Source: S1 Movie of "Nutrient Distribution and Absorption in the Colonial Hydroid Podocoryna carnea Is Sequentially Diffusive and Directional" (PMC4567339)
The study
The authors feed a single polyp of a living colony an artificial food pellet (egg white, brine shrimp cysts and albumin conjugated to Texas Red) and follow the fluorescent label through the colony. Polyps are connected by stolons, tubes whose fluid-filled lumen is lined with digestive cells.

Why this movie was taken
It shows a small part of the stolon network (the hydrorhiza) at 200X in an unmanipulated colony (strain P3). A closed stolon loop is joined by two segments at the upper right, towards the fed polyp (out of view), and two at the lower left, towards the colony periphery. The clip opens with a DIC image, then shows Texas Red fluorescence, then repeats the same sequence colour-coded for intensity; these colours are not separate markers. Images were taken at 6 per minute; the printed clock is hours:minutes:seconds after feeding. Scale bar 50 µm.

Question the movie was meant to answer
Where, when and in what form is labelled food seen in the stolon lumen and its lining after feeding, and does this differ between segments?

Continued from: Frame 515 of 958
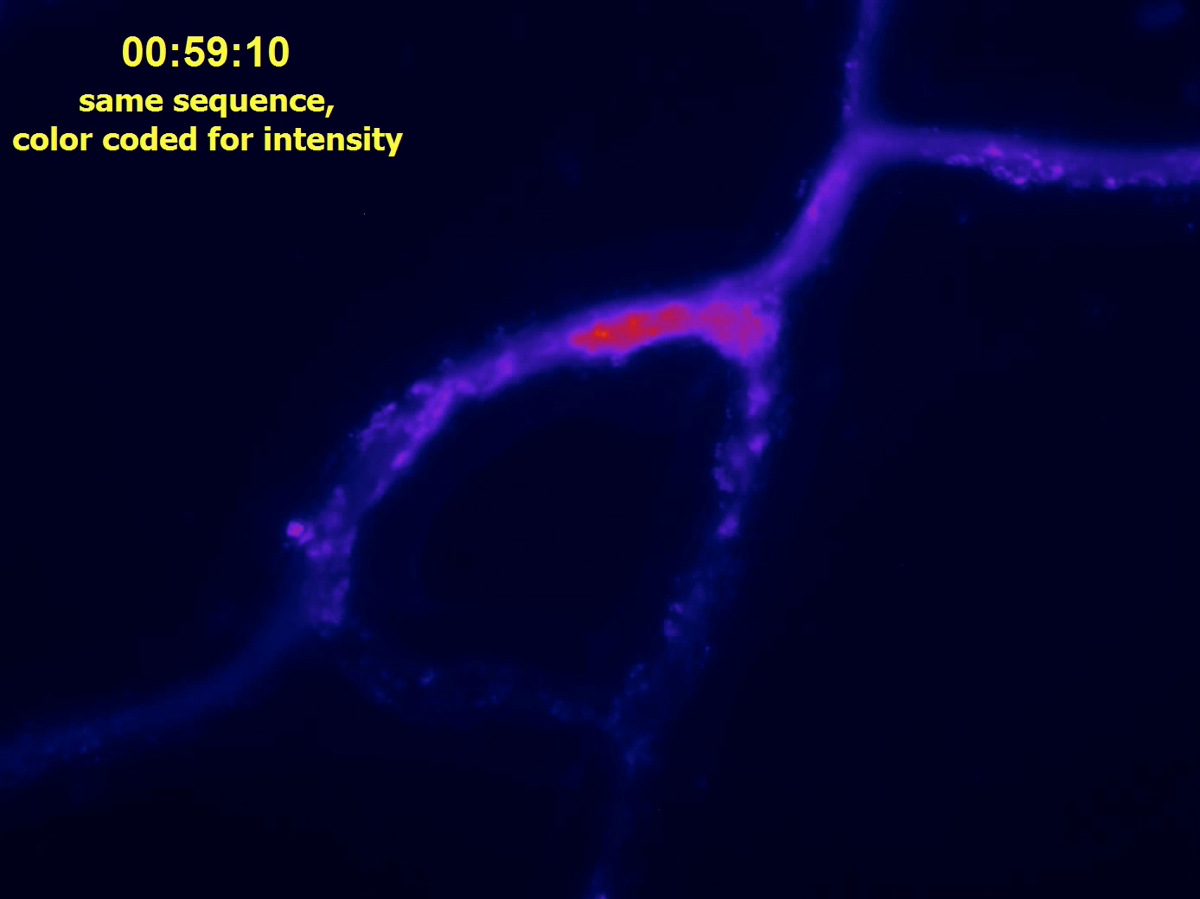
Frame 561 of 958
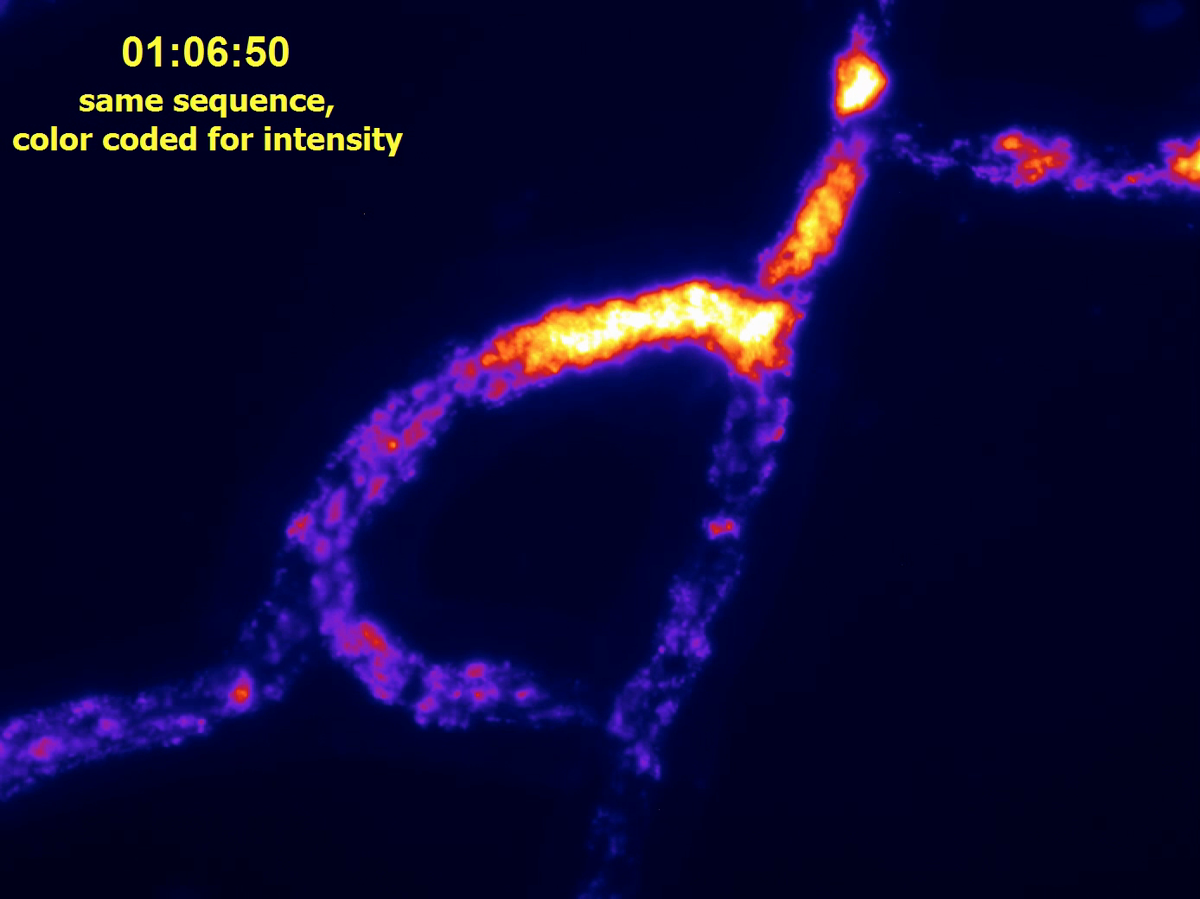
Food now moves through the shared gut in two forms, and the lining keeps part of each delivery. By 59:30, within 20 seconds, the smooth glow has washed out. It leaves grains around the loop, a clump at the loop's upper junction, a compact spot in the arm opposite the outer arm, and two clumps in the peripheral segment, so particles have crossed the loop. The junction clump slides partly into the joining segment by 1:00:10 and is back by 1:01:30, so it is loosely held and fluid probably moves back and forth. The opposite-arm spot stays throughout, and the joining segment keeps few grains although the pulse filled it, so passage alone does not ensure storage.

At 1:01:50 clumps reach the outer arm, the lower arm and the neck of the peripheral segment. A dense mass appears farther out there at 1:05:10, a tail of glow links it to the loop at 1:05:30, and it has gone by 1:05:50. Its direction isn't clear; it follows a faint glow in the outer arm, but later material may return.

By 1:06:10 a mass marks the junction toward the fed polyp, and by 1:06:50 coarse, dense material fills the joining segment and upper arm. It looks like packed particles delivered from the fed side. The outer and lower arms widen meanwhile, probably as their lumens fill.

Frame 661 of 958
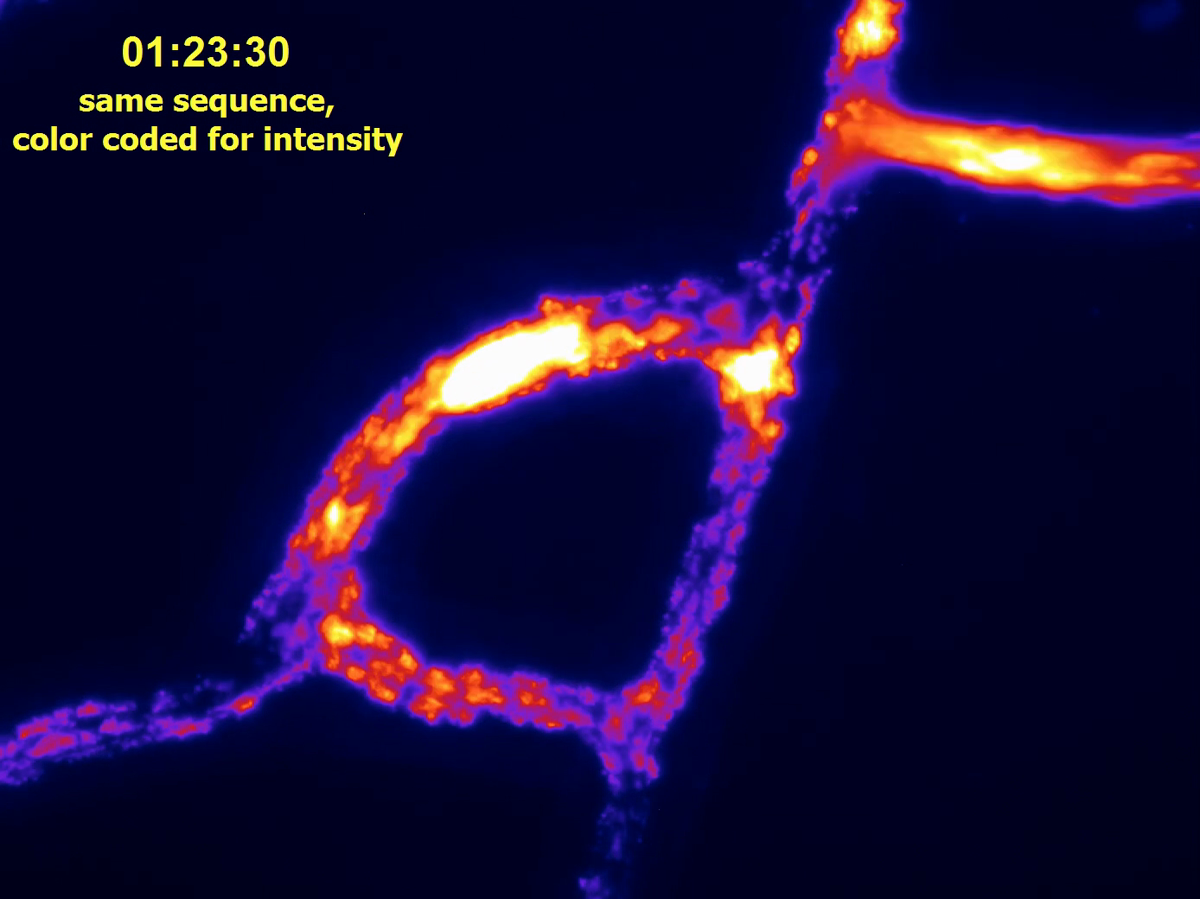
The lining gains much of its visible label as a packed mass moves on around the loop. That mass lingers in the upper arm from 1:06:50 to about 1:12:30, while another in the side segment toward the fed polyp slides to its junction between 1:09:30 and 1:10:10, supporting delivery from the fed side. At 1:13:30 a mass lies in the outer arm, at 1:13:50 label is smeared along the whole outer route, and by 1:14:10 it packs the outer–lower junction and enters the lower arm. This shows transport away from the fed polyp, covering some 60 µm in 40 seconds. The lower arm's label more than doubles in that passage and most of it stays.

By 1:18:10 granular clusters line the loop, and they barely change by 1:22:50, which favours storage in digestive cells.

At 1:23:10 a dense mass again fills part of the upper arm, and at 1:23:30 fluid-borne food fills the side segment smoothly while the segment joining them stays narrow and grainy. Food therefore still moves in separate packets. The joining segment retains relatively few grains despite having held a dense mass, so storage probably depends on contact time or local uptake. One peripheral segment keeps its rows, while the other's label still fades just past the junction.

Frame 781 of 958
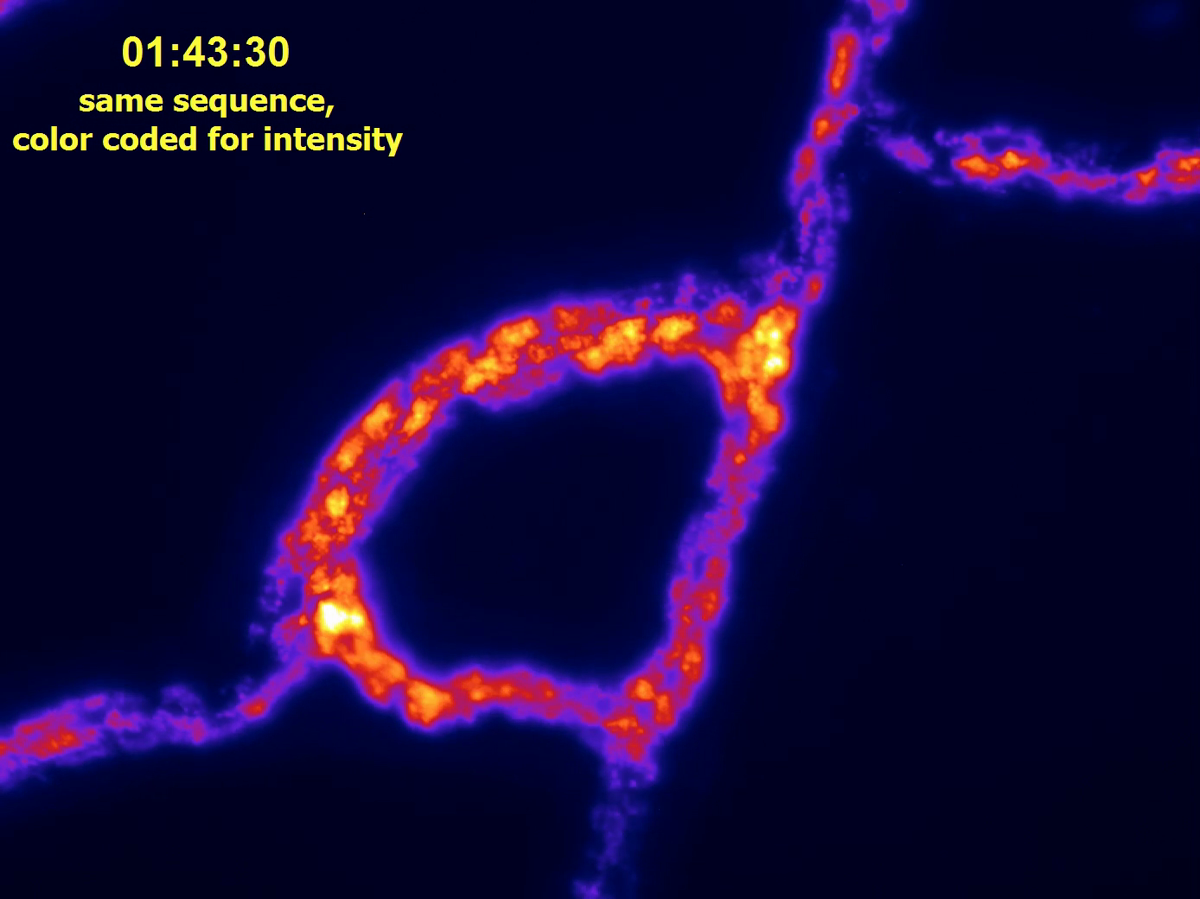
Food packets leave the lumen quickly, but the lining keeps its share and still gains. The smooth streak in the side segment toward the fed polyp is largely gone by 1:23:50, and the upper-arm mass has reduced to clusters by 1:24:10. The side segment then shows clusters that keep their places through 1:43:30, with little label next to its junction, although fluid-borne food had filled that stretch. Retention is therefore patchy even within one segment, probably because digestive cells differ in uptake or contact time.

At the loop's upper junction, the dense core resolves into clusters that barely move late in this interval. Trapping in slow flow may have helped load it, but the lining now seems to hold the food.

A smooth mass lies in the neck of the peripheral segment off the outer arm at 1:30:10, farther out at 1:30:30, and at the limit of view by 1:30:50, so food is being carried toward the periphery. Masses appear in the far part of the side segment between 1:35:50 and 1:38:30. A small mass in the upper arm at 1:38:50 is followed by a dense one at the outer–lower junction at 1:39:10. It fades over the next minute, but the junction stays brighter, so food probably settled there in addition to the bunching of tissue as the lower arm narrows. The opposite arm's label rises steadily by well over half. The other peripheral segment gains a little but stays faintest.

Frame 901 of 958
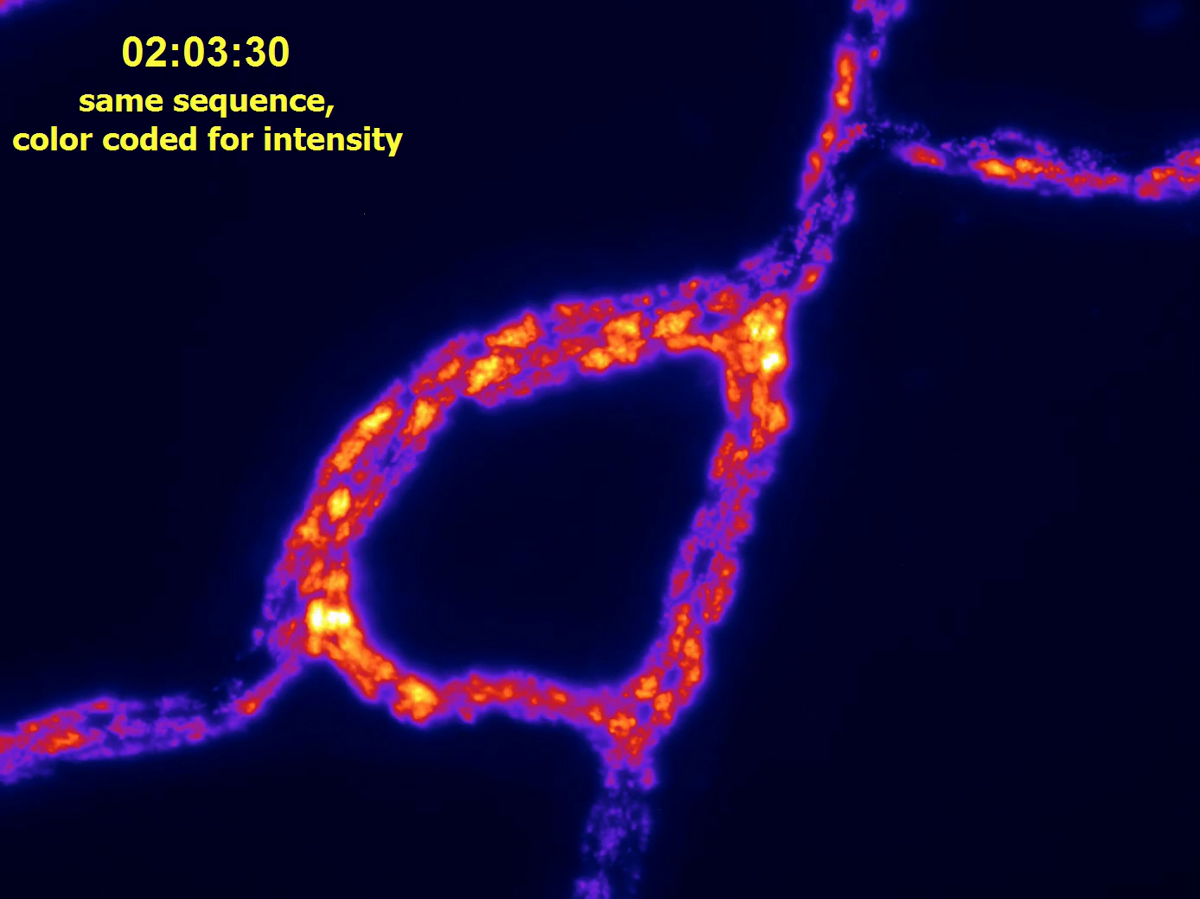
The stolons keep pumping poorly labelled fluid through an already loaded lining, and no dense food mass appears in this stretch. The main clusters of the upper arm and the compact outer-arm spot survive the cycles of swelling, favouring storage in digestive cells. The arm opposite the outer arm gains a little more label until about 1:50, then levels off.

A wide opening comes at 2:00:10, when rows part around darker gaps in several arms and the clusters dim. By 2:03:30 the lower arm has narrowed and the outer–lower junction has regained its brightness. This reversal points to tissue spreading and bunching rather than food lost and regained. Widths in the arms rise and fall largely together, roughly every 1.7 minutes, though the opposite arm and the segment joining the loop stay more open at 2:03:30.

The fainter peripheral segment widens too, from a thin streak at 1:43:30 to a broad, mottled band at 2:00:10 and 2:03:30, and its label rises by about half. Its lumen is therefore probably open, which DIC couldn't show, and its lining takes up some food; its low label more likely reflects little delivered or taken up than a blocked branch. Sharper focus at the end may exaggerate the grains.

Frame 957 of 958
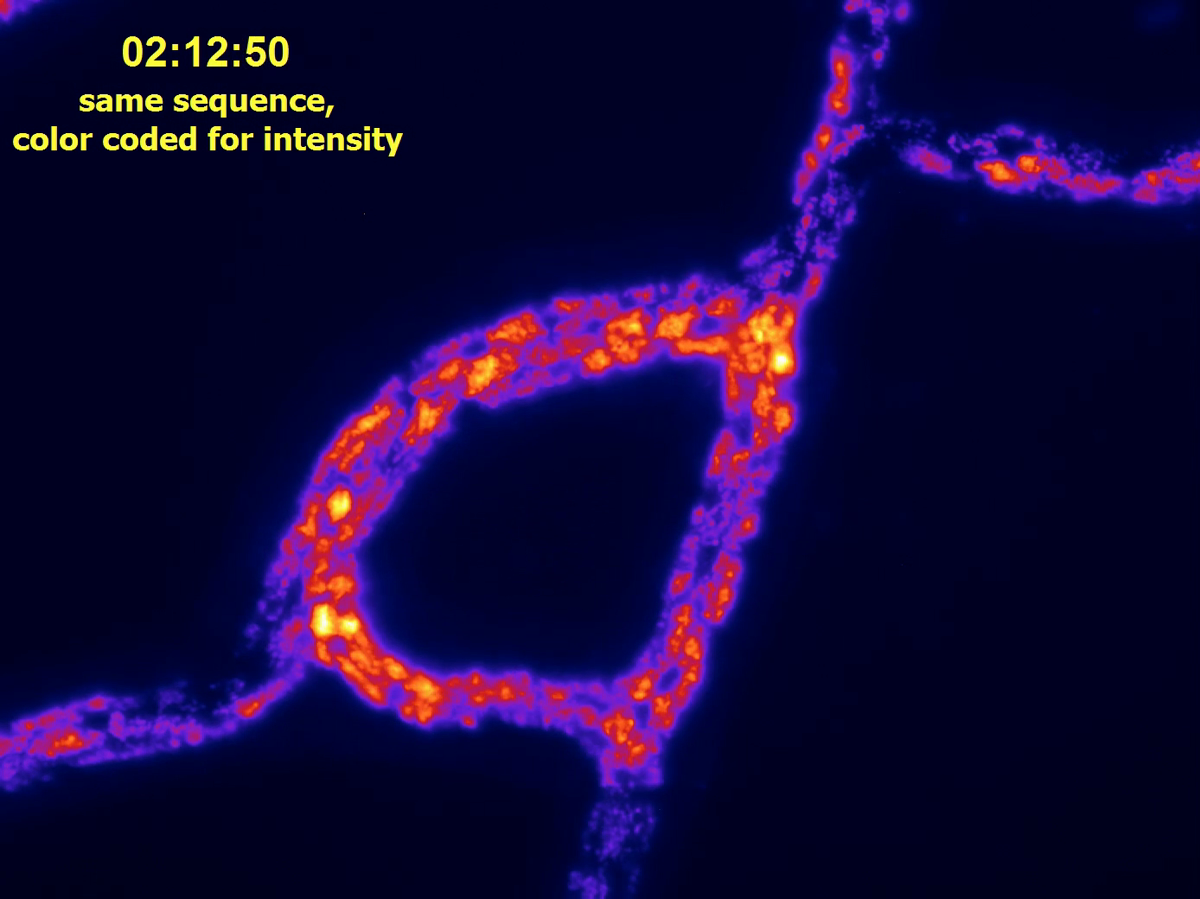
The digestive lining keeps its meal to the end of the record while gut fluid continues to open and close the stolons. The lower arm is narrow at 2:03:30, wider and paler by 2:04:50, partly narrowed at 2:06:50, wide again at 2:08:10, narrow at 2:09:30 and 2:11:30, then open at 2:12:50. Swellings recur about every two minutes but with uneven depth, and the outer and opposite arms follow in step. As the arms open, the bright cluster at the outer–lower junction spreads into separate spots and the opposite arm's rows part. Label in the outer, upper and opposite arms falls by less than about a tenth over these minutes, which bleaching could explain.

The main upper-arm clusters and compact outer-arm spot remain recognisable and no dense pulse appears, so most visible food is now probably in digestive-cell vesicles, though subcellular location isn't resolved. The fainter peripheral segment still shows only mottling past the junction. Lumen deliveries lasting seconds to minutes have thus left longer-lasting but uneven stores, probably reflecting differences in supply, contact time and uptake.

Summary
The hydrorhiza works as a shared gut: lumen fluid, probably pumped by polyp contractions, carries food past digestive cells that take some up. Times here follow the first pass; the intensity-coded replay shows the same images with a clock 30 seconds behind. At 55 minutes after feeding the lining held only weak spots. Particles reached the loop by 58:20. At 59:40 a smooth pulse filled both segments toward the fed polyp, the upper arm and the outer arm; it had washed out by 1:00:00, leaving clumps in the loop and in the peripheral segment beyond it. Dense, probably particulate masses followed at 1:06:40–1:16 and 1:23:40–1:24:00. One passed down the outer arm to the outer–lower junction at 1:14:00–1:14:40 and loaded the lower arm. Another was carried out along the peripheral segment at 1:30:40–1:31:20. The last reached the outer–lower junction at 1:39:40.

By about 1:18–1:20 granular label lined the loop, and many clusters then kept their places to the end (2:13:00). Label kept rising until about 1:50 in some segments: the arm opposite the outer arm roughly doubled after 1:23, with no dense mass seen in it, while the lower arm did not gain. Meanwhile the arms swelled and narrowed together about every 1.7 minutes around poorly labelled fluid, and tissue bunching and spreading explains much of the short-term brightening and dimming. Individual deliveries took seconds to minutes; storage outlasted them.

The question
Largely, for this small field. Labelled food appears in the lumen as a smooth glow (frames 39, 515) and as dense, packed-looking masses (frames 561, 661), between about 58 minutes and 1:40. In the lining it appears as persistent grains and clusters, established by about 1:18–1:20 (frames 159, 661), still increasing in places until about 1:50, and present at the end (frames 479, 957). Segments clearly differ: the loop and one peripheral segment retain much label, the joining segment relatively few grains despite receiving pulses, and the other peripheral segment about a quarter of the opposite arm's label for the same length. The movie doesn't resolve vesicles, show whether albumin is intact, or separate supply from uptake as the cause. Without a pre-feeding image, the earliest spots could be autofluorescence, and some later gain could be dye brightening.

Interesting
1. Strong label stops abruptly just past the lower-arm junction, although the segment beyond swells and slowly gains some label (frame 957). Digestive cells there may take up less, or flow may seldom carry food in. The boundary is clear, its cause isn't. Tracer beads alongside labelled albumin would separate delivery from uptake.

2. The stretches next to junctions, in the joining segment and the side segment toward the fed polyp, hold few grains although lumen food filled them (frames 515, 957). Fast flow may shorten contact, or cells may differ locally. I'm moderately sure of the pattern, from one loop. Mapping flow speed and retained label across many junctions would test it.

3. The stolons continue to swell, about every 1.7 minutes, after dense masses cease (frames 781–957). That is faster than the roughly 4–7 minute lumen cycles reported in intact, growing P. carnea stolons [PMC4659590]. Pumping may also serve mixing or exchange of digestion products. The swelling is clear, its function a guess. Filming polyps and stolons together, with and without nearby polyps and in starved colonies, would test what drives it.

